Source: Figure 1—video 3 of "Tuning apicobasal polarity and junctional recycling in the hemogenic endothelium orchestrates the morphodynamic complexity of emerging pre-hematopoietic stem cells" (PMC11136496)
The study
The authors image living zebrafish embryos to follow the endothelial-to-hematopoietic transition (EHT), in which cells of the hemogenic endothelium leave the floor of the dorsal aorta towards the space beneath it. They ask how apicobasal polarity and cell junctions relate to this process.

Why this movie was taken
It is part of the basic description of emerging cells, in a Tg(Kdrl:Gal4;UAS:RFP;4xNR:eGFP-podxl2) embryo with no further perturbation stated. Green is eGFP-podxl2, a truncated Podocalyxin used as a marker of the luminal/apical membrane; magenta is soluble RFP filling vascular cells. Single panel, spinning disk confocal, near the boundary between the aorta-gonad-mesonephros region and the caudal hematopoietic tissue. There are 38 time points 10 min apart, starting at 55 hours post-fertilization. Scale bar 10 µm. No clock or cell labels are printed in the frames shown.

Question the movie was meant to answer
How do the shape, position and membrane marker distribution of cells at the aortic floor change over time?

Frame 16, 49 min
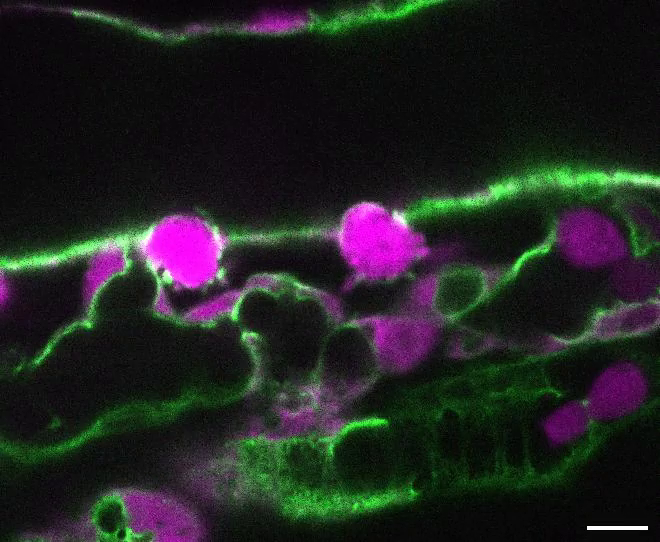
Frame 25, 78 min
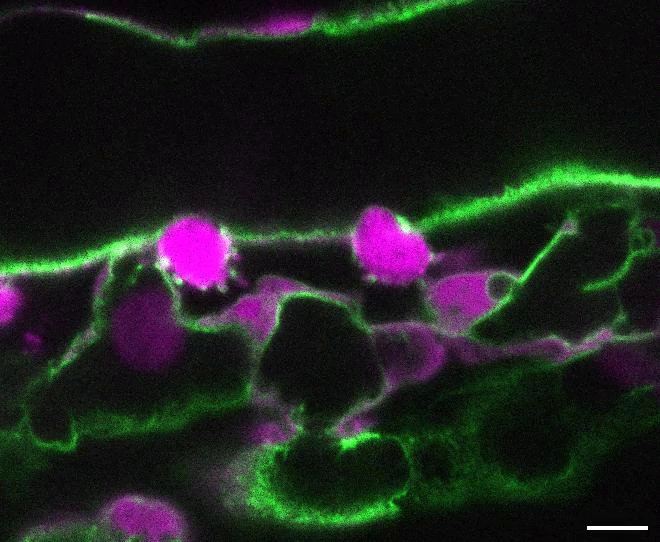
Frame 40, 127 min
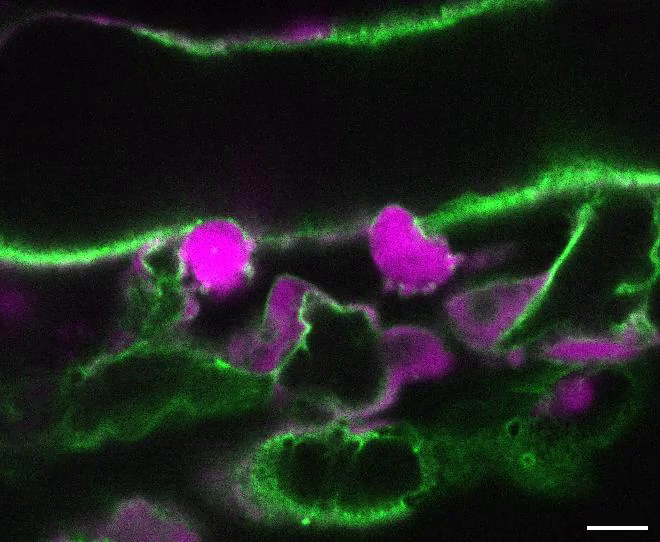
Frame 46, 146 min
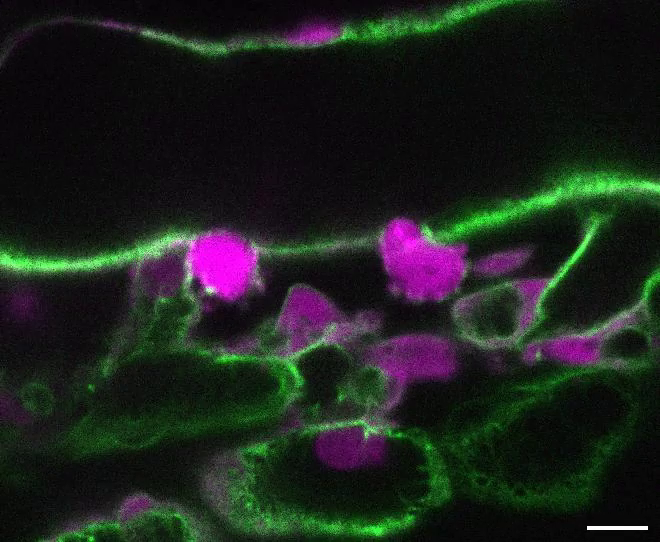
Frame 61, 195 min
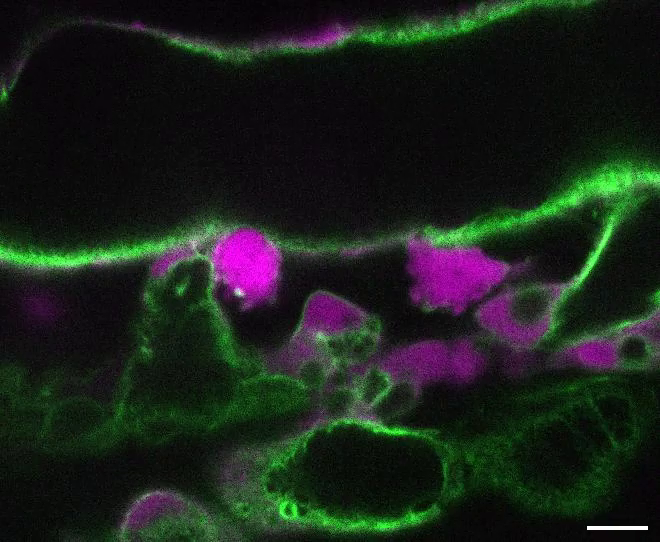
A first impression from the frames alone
The cell folds for over 100 min around one persistent contact, which moves from its flank to its top before closure. Frames show one podxl2-rich notch at the same neighbour from 49 to 188 min. The cell flattens, bulges back into the lumen, becomes bean-shaped and keeps only a luminal knob before it is covered at 195 min. The opposite neighbour makes no such notch. Inference: release may be limited by one asymmetric junction, or one neighbour may actively crawl over the cell, unlike a ring that narrows evenly. The left cell stays near-spherical over the same period, so the deformation is specific to this cell.

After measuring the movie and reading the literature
One neighbour overlaps and dents an exiting cell
In one of two future blood cells seen leaving the zebrafish aorta, the edge of a single neighbour dents the cell for over two hours, drifting slowly from its flank to its top and then sweeping across within about 50 minutes.

The tests that would establish a mechanism are not available here: there are no volumes through time, junction marker, laser cut or separately labelled neighbours. What follows is what one optical plane shows, for two cells in one embryo.

Two round, unpolarised cells leave the floor of the aorta. The first reader saw the right one fold around its contact with a bright neighbour. The pixels bear this out for that cell, 1 of 2. It is nearly round for 40 minutes; from 60 to 210 minutes its aspect ratio is mostly 1.3 to 1.6. The dent is always at the same edge by eye. As a measured concavity it is shallow, 1 to 1.8 µm, and below 0.7 µm between 70 and 100 minutes. The left cell stays round meanwhile.

The contact's route is clearer. Relative to the cell's centre the edge moves 2.5 µm in 100 minutes, then 4.9 µm in 50, ending over the far side, while the opposite edge stays in place along the vessel. The opening shrinks from about 9 to 2 µm by 200 minutes; a small knob persists until about 240.

Several measurements limit the one-sided reading. The opposite contact climbs the cell by 3 to 4 µm, and a concavity appears on that side too from 170 minutes. The left cell, covered later, is also overlapped more from its bright outer side, but an automatic measure shows only a weak, noisy bias, less than my hand reading suggested. It also dimples late, so it is not an undeformed control. Both inner contacts meet the same dim stretch of floor, so brightness and side are confounded.

Nor is the mover settled. By 190 minutes the cell's own shift supplies a quarter to a half of the sweep, depending on the reference. Crawling is plausible; a taut edge under which the cell sinks would look alike.

The source paper already reads this movie as neighbours crawling over the cell, but as converging, and its model is symmetric. No figure examined shows the bean stage. The group's 2018 paper is closest: in constricting cells the two poles travelled unequally in 9 of 10 cases, and the opening closed steeply once below about 2 µm. Unequal poles and late rapid closure are therefore known. What remains new is a neighbour-centred fold, and its path, in one unpolarised cell. Volumes of several such cells would decide whether it is general.

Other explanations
1. Multi-neighbour or ring closure cut off-centre (about 0.3). For: one plane; pol- cells contact two or three neighbours including lateral ones; Fig. 8D models endothelial cells moving along the lateral sides of hemogenic cells; late concavity on both sides. Against: stable area and one notch position for over two hours.

2. The cell slides or sinks under a passive taut edge (about 0.35 as main driver; overlaps with the best explanation). For: the cell shifts 1.3-2.3 µm toward that neighbour by 190 min. Against: the edge moves at least as much in both frames to 190 min.

3. Visibility bias (about 0.2 for the one-sidedness): the opposite floor is dimmer, about 0.35-0.65 of the bright side, so its lip may be unseen. Against: the RFP outline shows no left notch through 160 min, independently of green.

4. Focus drift or display artefact (about 0.05).

5. Drag by blood flow: flow direction is not marked; cannot tell.

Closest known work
PMC6105311 (Lancino 2018, opened) is nearest. In EHT cells undergoing apical constriction, the two ZO-1-rich poles move along the vessel 'often with an imbalance of migration distance': 9 of 10 cells unequal. The A-P luminal distance narrows unevenly and drops steeply below about 2 µm before exit. Same: unequal poles, uneven then fast closing. Different: those are cup-shaped, constricting cells; in the passages read no neighbour dents a bulging cell.

PMC11136496 (source, opened): same cell and crawling idea; closure presented as converging; fold not described.

PMC8085226 (opened, passages): aorta-scale mechanics, actin ring, neighbours accommodating their shape.

PMC7810754 (abstract only): neighbour lamellipodia and discontinuous cables in apoptotic extrusion.

Left as new: the neighbour-centred fold in one pol- cell and its measured path.

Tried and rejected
Phase correlation of the roof did not follow visible roof features early on; an RFP roof patch and the left cell served as references, though both are cells and the patch jumps by several pixels. Automatic angular coverage of green was unstable for the right cell and failed for the left. Hand readings of the left cell were replaced by an automatic tip measure at three thresholds, which is noisy and fails for at least one threshold at 290 min and from 310 min. Right-cell contours after about 270 min were not used. Static pol+ stacks cannot test a movement.

